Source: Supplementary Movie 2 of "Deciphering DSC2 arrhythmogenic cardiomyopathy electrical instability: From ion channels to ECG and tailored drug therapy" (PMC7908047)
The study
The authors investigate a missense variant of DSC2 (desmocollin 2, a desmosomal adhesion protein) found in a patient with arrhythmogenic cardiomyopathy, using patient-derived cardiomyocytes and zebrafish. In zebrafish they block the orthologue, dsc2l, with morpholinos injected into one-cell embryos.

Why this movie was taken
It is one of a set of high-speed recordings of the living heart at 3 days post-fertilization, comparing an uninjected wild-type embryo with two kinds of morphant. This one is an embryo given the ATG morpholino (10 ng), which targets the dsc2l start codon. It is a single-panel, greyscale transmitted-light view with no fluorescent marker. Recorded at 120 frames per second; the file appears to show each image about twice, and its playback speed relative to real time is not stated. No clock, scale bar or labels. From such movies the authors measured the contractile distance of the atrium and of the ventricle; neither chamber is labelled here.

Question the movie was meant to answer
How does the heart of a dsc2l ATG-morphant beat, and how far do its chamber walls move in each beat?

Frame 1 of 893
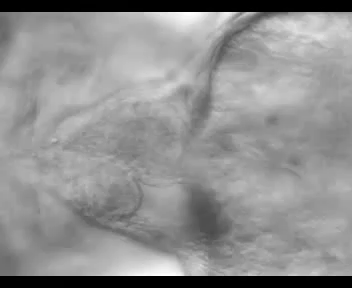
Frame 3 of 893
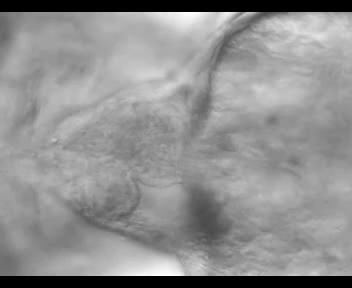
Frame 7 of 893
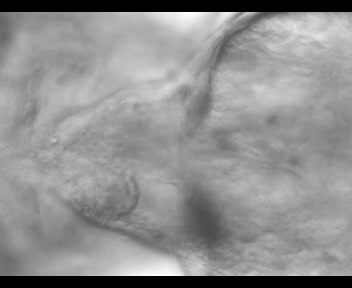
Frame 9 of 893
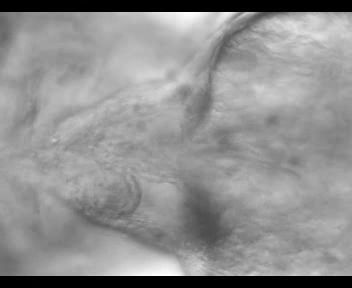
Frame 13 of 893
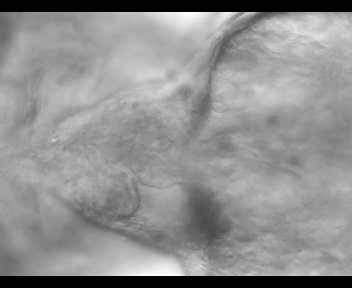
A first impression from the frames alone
Stable 2:1 atrioventricular rhythm through the whole recording. The ventricle contracts once for every two atrial emptyings (about 40 against 80; about 22.4 against 11.2 file frames), with no extra or missing beat and no switch to 1:1. The background says only that contractile distance was measured, so a rhythm fault is not explained by it. Depletion of a desmosomal cadherin would be expected to weaken contraction; a fixed-ratio conduction or refractoriness limit is a different phenotype. It also matters for the measurement, because ventricular stroke taken at half the rate, with longer filling, is not directly comparable with 1:1 controls. The cause (dsc2l loss, morpholino toxicity, temperature, anaesthetic) cannot be told from one embryo.

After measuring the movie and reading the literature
Heart's ventricle skips every other atrial beat
In one zebrafish embryo given the dsc2l start-codon morpholino, the ventricle contracts only 40 times for 80 atrial contractions, a steady 2:1 rhythm that was not seen in the one uninjected or the one splice-morphant movie and that the paper does not mention; its cause is untested.

What could not be tested comes first. One embryo was filmed per condition, with no voltage or calcium signal, no control morpholino and no stated temperature or anaesthetic. The one replication test available came out against a general dsc2l effect: the splice morphant beats 1:1, 21 beats in each chamber.

What is seen is clear. In this ATG morphant the atrium empties 80 times at regular intervals and the ventricle contracts 40 times; the spectral ratio is 2.008. The half-rate movement sits mainly in the rounded chamber, while the thin-walled, blood-filled chamber beside the yolk moves at full rate in the same images, so lost frames are not the cause. On alternate atrial beats the ventricular free wall moves inward about 6 pixels; on the others it moves outward about 1 pixel, without overlap. Repeating this along five lines across the free wall gave an inward stroke on at most 1 of 40 blocked beats. Three lines elsewhere could not be tracked, so a contraction limited to those walls is not excluded. Four of 39 ventricular cycles did not count two atrial beats; they form two 3-then-1 pairs with a tie at the boundary image. The uninjected embryo beats 1:1, 89 and 89.

The paper says heart rate was unaffected and uses these movies only for contraction. Figure 2B plots one rate per fish, with no ATG morphant below about 104 per minute. If the file plays in real time, which is assumed, this ventricle beats about 80 and its atrium about 161 per minute. Either such fish were not among those sampled, or the counter followed the atrium; I cannot say which.

Two-to-one block is a familiar rhythm in zebrafish larvae, usually from a prolonged ventricular action potential or drugs. The nearest desmosomal case is a desmoplakin mutant with more atrial and fewer ventricular beats. DSC2 binds connexin43, and a DSC2 patient had slow ventricular conduction, so a conduction fault is plausible. Refractoriness would sit awkwardly with the short action potential in the authors' patient cells. The movie cannot separate them.

My judgement: the rhythm is real (0.96); functional atrioventricular block is a strong inference (0.88); dsc2l loss as the cause is weak (0.18), with non-specific morphant illness or recording conditions more likely. What is left as new is a stable 2:1 rhythm in one dsc2l morphant. Scoring both chambers in the authors' roughly 20 recordings per group would show whether it recurs.

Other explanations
1. Chambers swapped: fast chamber is thin-walled, blood-filled and on the yolk side, and the other contracts after it, as in Movie 1. About 0.03.
2. Strong-weak alternans at 1:1: no inward stroke on blocked beats along the free wall; a contraction confined to the untrackable walls or another plane is about 0.05.
3. Decimation or aliasing: the same images show the atrium at full rate and the half-rate signal is local. About 0.01.
4. Ventricular refractoriness (long action potential), the classical zebrafish cause (PMC7844309); opposite to the short action potential that the source paper reports in patient cells. About 0.4 as mechanism, untested.
5. Canal conduction failure (reduced coupling or sodium current; patient cells have lower sodium current). About 0.5 as mechanism, untested.
6. Independent ventricular escape rhythm: 40 phase-locked cycles speak against it. About 0.02.
7. Anaesthetic or temperature: the Methods passages read state neither for these movies. Open.

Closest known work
NEAREST, PMC10700616 (opened): desmoplakin zebrafish mutants at 3 dpf, atrial heartbeats increased and ventricular heartbeats diminished (Supp. Fig. 8, which I did not see). Same: desmosome loss with diverging chamber rates. Differs: dsp, not dsc2l; no fixed 2:1 ratio in the passages read. LEFT AS NEW: a stable 2:1 ratio in one dsc2l ATG morphant.
PMC7844309 (opened): 2:1 block in breakdance/hERG mutants, hERG morphants and with QT-prolonging drugs. Same rhythm, other gene.
PMC10531093 (opened): drug-induced 2:1 block scored from larval videos. Same rhythm and method, drug cause.
PMC3085091 (opened): DSC2-connexin43 binding and slow right-ventricular conduction in a patient; no AV block reported in passages read.
PMC5587339 (opened): HSPB7 loss, intercalated-disc and conduction defect in adult mouse.
PMC7908047 (source, opened): same embryo, rhythm not reported.
The earlier dsc2 zebrafish paper (source reference 9) was not read; PMC1698714, tried from memory as a possible match, is not in the open collection. Its chamber rates are therefore unknown to me.

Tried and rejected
Dropped or extra ventricular beat: the one gap was a tracking miss. Small contraction on blocked beats: none on the free wall; other walls could not be tracked. Half-rate motion in wild type or splice morphant: none tied to a chamber; the splice inflow region shows slow drift (peak 0.026, not half of 0.061). Alternating atrial intervals: 10.9 v 11.4 frames in one region, less than one image step and weaker elsewhere, possibly crosstalk from the ventricle; not claimed.

